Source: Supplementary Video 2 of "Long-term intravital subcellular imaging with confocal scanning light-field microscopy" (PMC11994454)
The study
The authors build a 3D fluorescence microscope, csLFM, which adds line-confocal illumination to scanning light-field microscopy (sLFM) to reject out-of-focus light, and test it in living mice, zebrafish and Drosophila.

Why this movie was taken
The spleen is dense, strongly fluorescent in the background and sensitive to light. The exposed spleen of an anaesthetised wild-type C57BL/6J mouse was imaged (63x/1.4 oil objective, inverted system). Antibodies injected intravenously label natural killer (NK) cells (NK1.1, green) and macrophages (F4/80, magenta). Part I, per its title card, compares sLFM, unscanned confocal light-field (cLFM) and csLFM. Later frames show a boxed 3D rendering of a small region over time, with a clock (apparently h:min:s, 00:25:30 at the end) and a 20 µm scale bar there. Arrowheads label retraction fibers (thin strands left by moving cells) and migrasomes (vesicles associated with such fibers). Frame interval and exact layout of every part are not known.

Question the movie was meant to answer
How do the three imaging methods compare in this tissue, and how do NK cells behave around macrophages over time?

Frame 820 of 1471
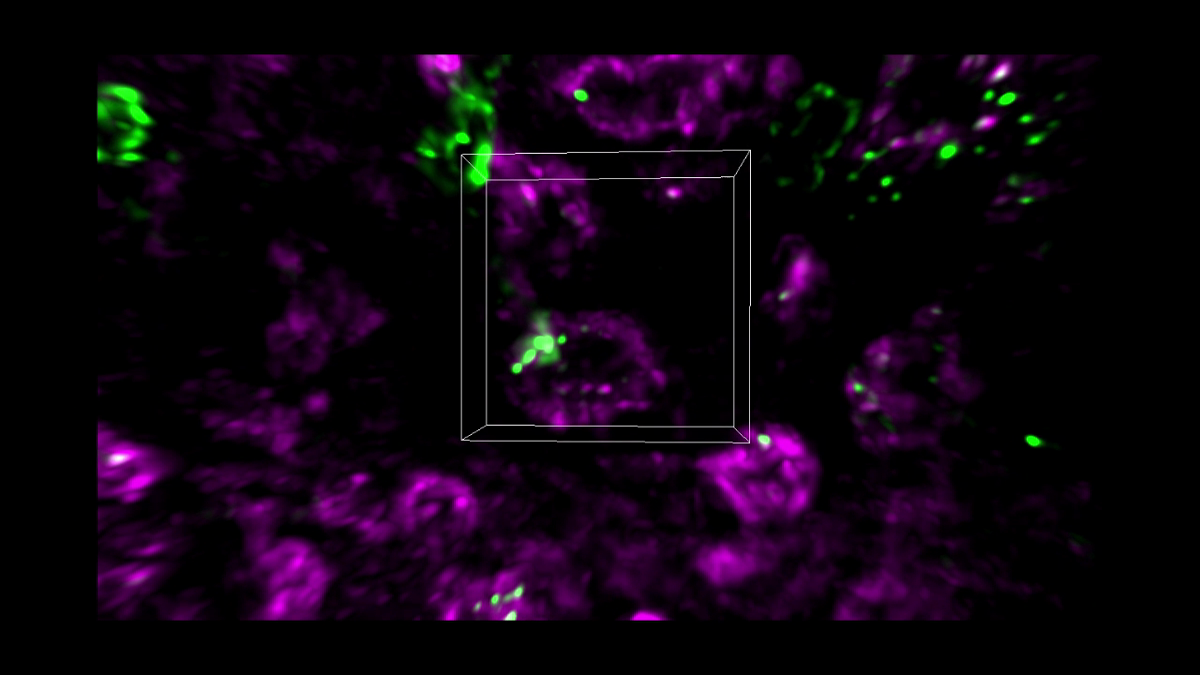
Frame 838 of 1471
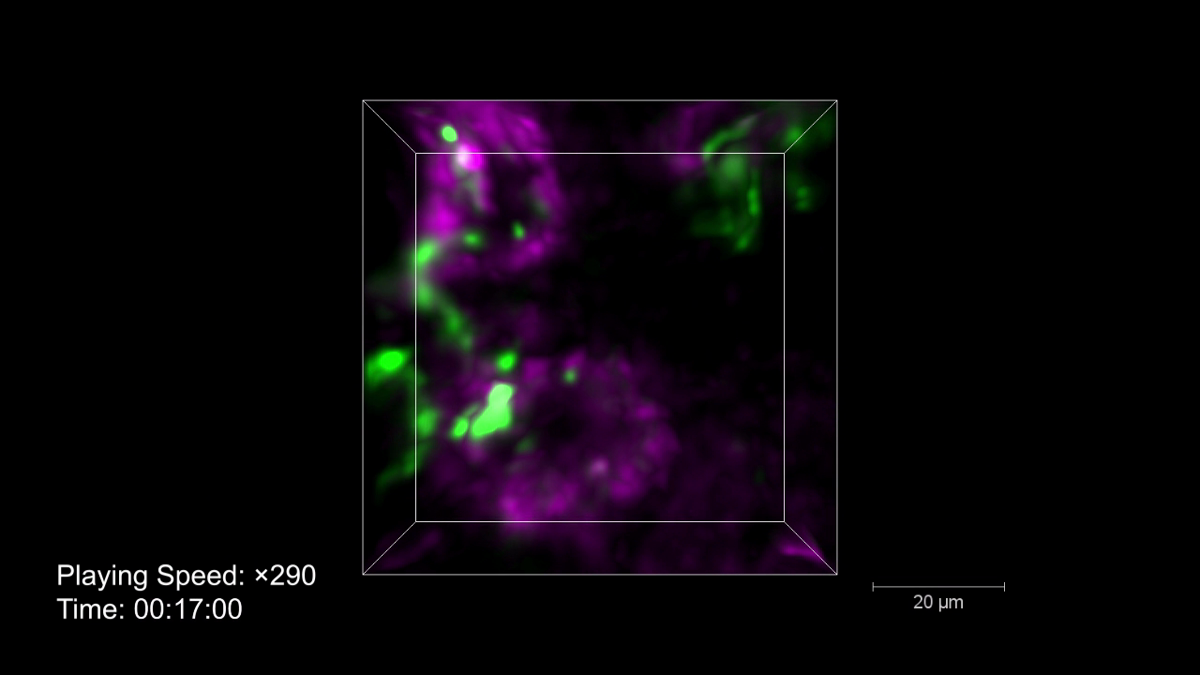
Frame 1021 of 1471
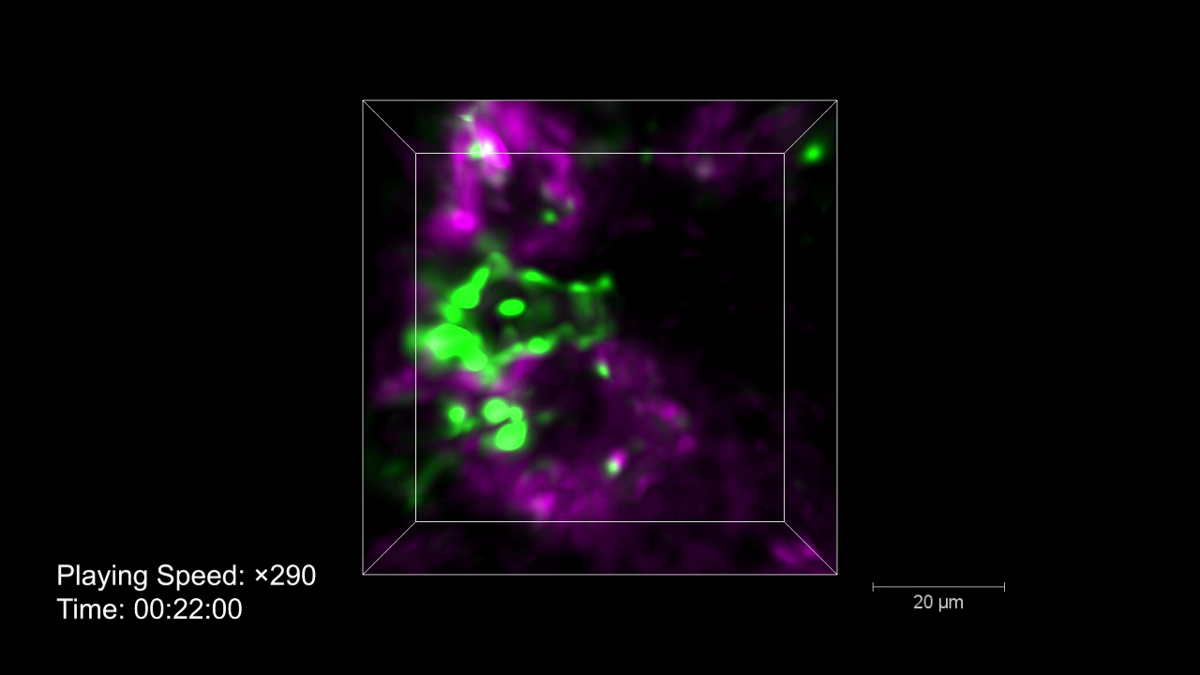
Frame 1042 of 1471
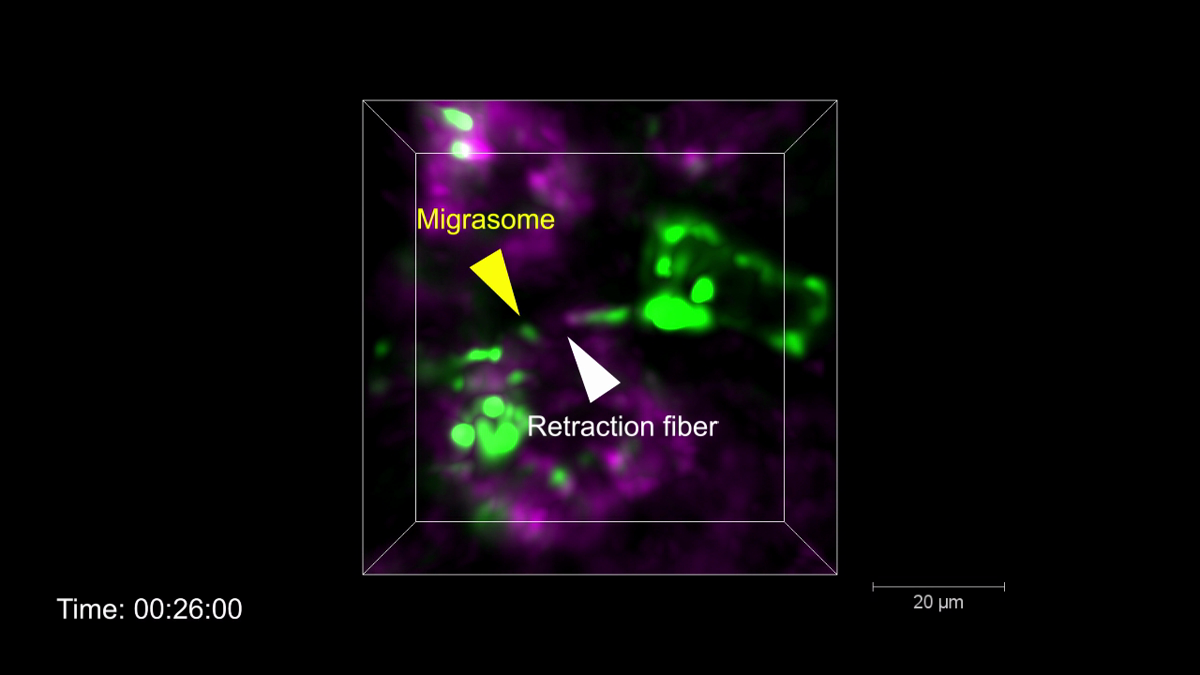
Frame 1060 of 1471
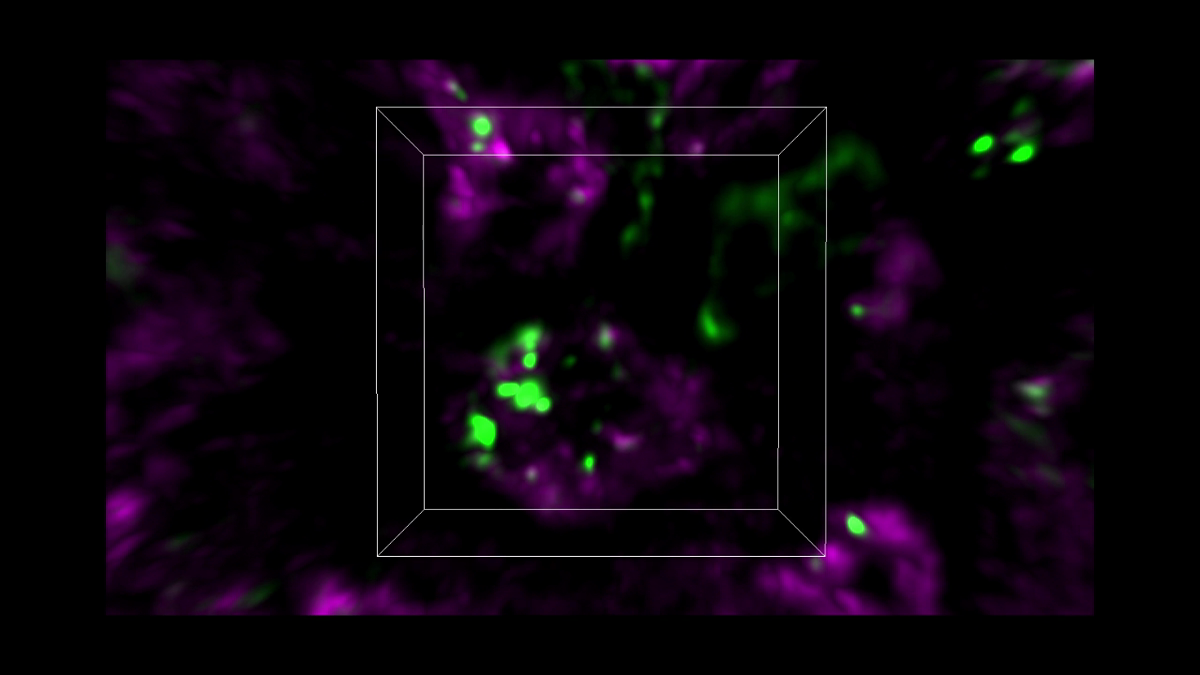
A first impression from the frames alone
The tether includes F4/80-positive membrane, so two cells' membranes may be drawn out together. Seen: at 25:00 (frame 957) a thin faint F4/80 line leaves the NK1.1-rich rear toward the labelled dot. At 25:30 (1040) the fiber is F4/80-positive at its near end and NK1.1-positive toward the NK cell, while the macrophage rim lies apart. A change of marker along one straight thin strand is more specific than general overlap. Inference: NK membrane may be anchored to a macrophage tether, or the macrophage may be losing membrane to the NK cell, so transfer could run both ways rather than only from NK cell to macrophage.

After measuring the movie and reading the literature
Macrophage marker rides on NK cell tethers
In both of the two encounters shown in this movie of a living mouse spleen, the thin strand left as a natural killer cell crawls off a macrophage carries the macrophage's surface marker as well as the NK cell's, and that marker reaches the strand only as the NK cell leaves.

What cannot be tested comes first. The movie is a rendering without depth, the labels are surface antibodies, and it shows two encounters picked by the authors. Membrane origin, pulling and transfer are therefore inference.

The observation holds. When an NK cell leaves a macrophage, the strand between them carries F4/80 as well as NK1.1, in 2 of 2 encounters. In the first, at 25:30 (frame 883), F4/80 is 108 at the macrophage-side tip, where NK1.1 is 36, and about 20 where NK1.1 peaks at 216. This is one time point; its replays are the same pixels. In the second, which the first reader did not use, F4/80 patches lie on the tether in five sampled frames. Leakage is excluded, since saturated NK membrane shows F4/80 of only about 20.

Timing is the main evidence. F4/80 at the strand sites is 8-30 at 16 earlier times in the first encounter and 5-42 at 17 in the second, then rises to 100-114 and 79-158 at departure; in the second it falls back to 18 and 1. Searching each whole box for the same quiet-then-on step finds it only on the tether: one patch in the first, two in the second. In the first, the F4/80 edge also moves about 40 px toward the leaving cell, and its tip stays put.

Several results weaken this. Steps of similar size occur elsewhere at other times (331 px at frame 859, against 449 on the strand). Shifted masks match the overlap in 4-8% of placements. In frames 877 and 880 the NK rear covers the site. The two channels lie 3-7 px apart, so two adjoining strands fit as well as one.

The best reading is that macrophage membrane is drawn out beside the NK strand and stays with or returns to the macrophage. An active macrophage process, or one at another depth, remains possible. That the NK cell carries macrophage membrane away is not supported: the departed cell looks pure green.

The paper's Fig. 3d and 3e show the same mixed colour without comment, while the text passages read describe only NK-derived fibers. The nearest paper I opened found macrophage blebs on NK cells in suspension but did not see them form in intact tissue (PMC3365896); CD36 transfer from macrophages to NK cells is known in co-culture (PMC13547247). What is left as new is the marker appearing on the tether in living tissue, in two events. The authors' raw two-channel volumes would settle depth: trace both markers in 3D along every departing fiber, then repeat with genetic membrane reporters.

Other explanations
1. The macrophage actively extends a thin process beside the leaving NK cell, without being pulled (about 18%). For: channels separate along the strand; macrophage edge advances. Against: onset at detachment in 2 of 2. Not separable without force or actin data.
2. A separate F4/80 process, or macrophage edge, at another depth, overlapping in projection (about 14%). For: no z data; shift null 4-8%; other steps at other times. Against: a box-wide search finds the step only on the tethers.
3. F4/80 antibody or macrophage fragments already on the NK rear, then left along the fiber (about 10%). For: pale rear at 25:00. Against: fixed tip; NK body not F4/80-positive.
4. Leakage, compositing or sequential-channel offset (about 3%). Against leakage; excitation 561 and 640 nm. Channel order was not found in the Methods passages read; an offset can displace a channel but not create F4/80 signal, though fast recoil between channels could exaggerate the colour step.

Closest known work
NEAREST: PMC3365896 (opened). Lymph node NK cells and IL-17-committed lymphocytes carry CD169+ macrophage blebs in suspension. Same: macrophage membrane with NK cells. Differs: CD169, lymph node; not seen forming in intact-node imaging, preparation effect favoured.
- PMC13547247 (opened): NK cells take CD36 from macrophages by trogocytosis, in co-culture. Same cell pair; no tether found in the passages read.
- PMC11994454 (source, opened): same images, fiber read as NK-derived.
- PMC3022012 (opened by keyword, no match; abstract): macrophages nibble antibody-coated B cells, in vitro.
- PMC3480409 (opened by keyword, no match; abstract): human NK nanotubes to target cells in vitro.
- PMC11900186, PMC9950420 (abstracts only): retraction fibers and migrasomes from the migrating cell itself.
LEFT AS NEW: a macrophage marker appearing on an NK tether in intact tissue during detachment (2 events).

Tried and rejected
- Counting replays as repeats: identical pixels.
- Leakage: rejected by the NK body control.
- Shift null: 4.2% and 7.9%, suggestive only.
- Step search: unique to the tether in place at the departure onset, but not unique in time.
- Drift by phase correlation returned exactly zero for all pairs, so not used.
- F4/80 gain by the NK body: none seen; cells may differ.
- MOESM5 fiber as comparison: tip lacks CD11c, base has some; the arrowhead contaminates the numbers, so read by eye only.
- Every third frame is decoded; a 30 s time point may be missing between 880 and 883, and Fig. 3d at 25.5 min does not look like frame 883.
- Correction to my first version: MOESM5 was also viewed in crops, and frames 877 and 880 were counted as strand although the NK rear covers them.

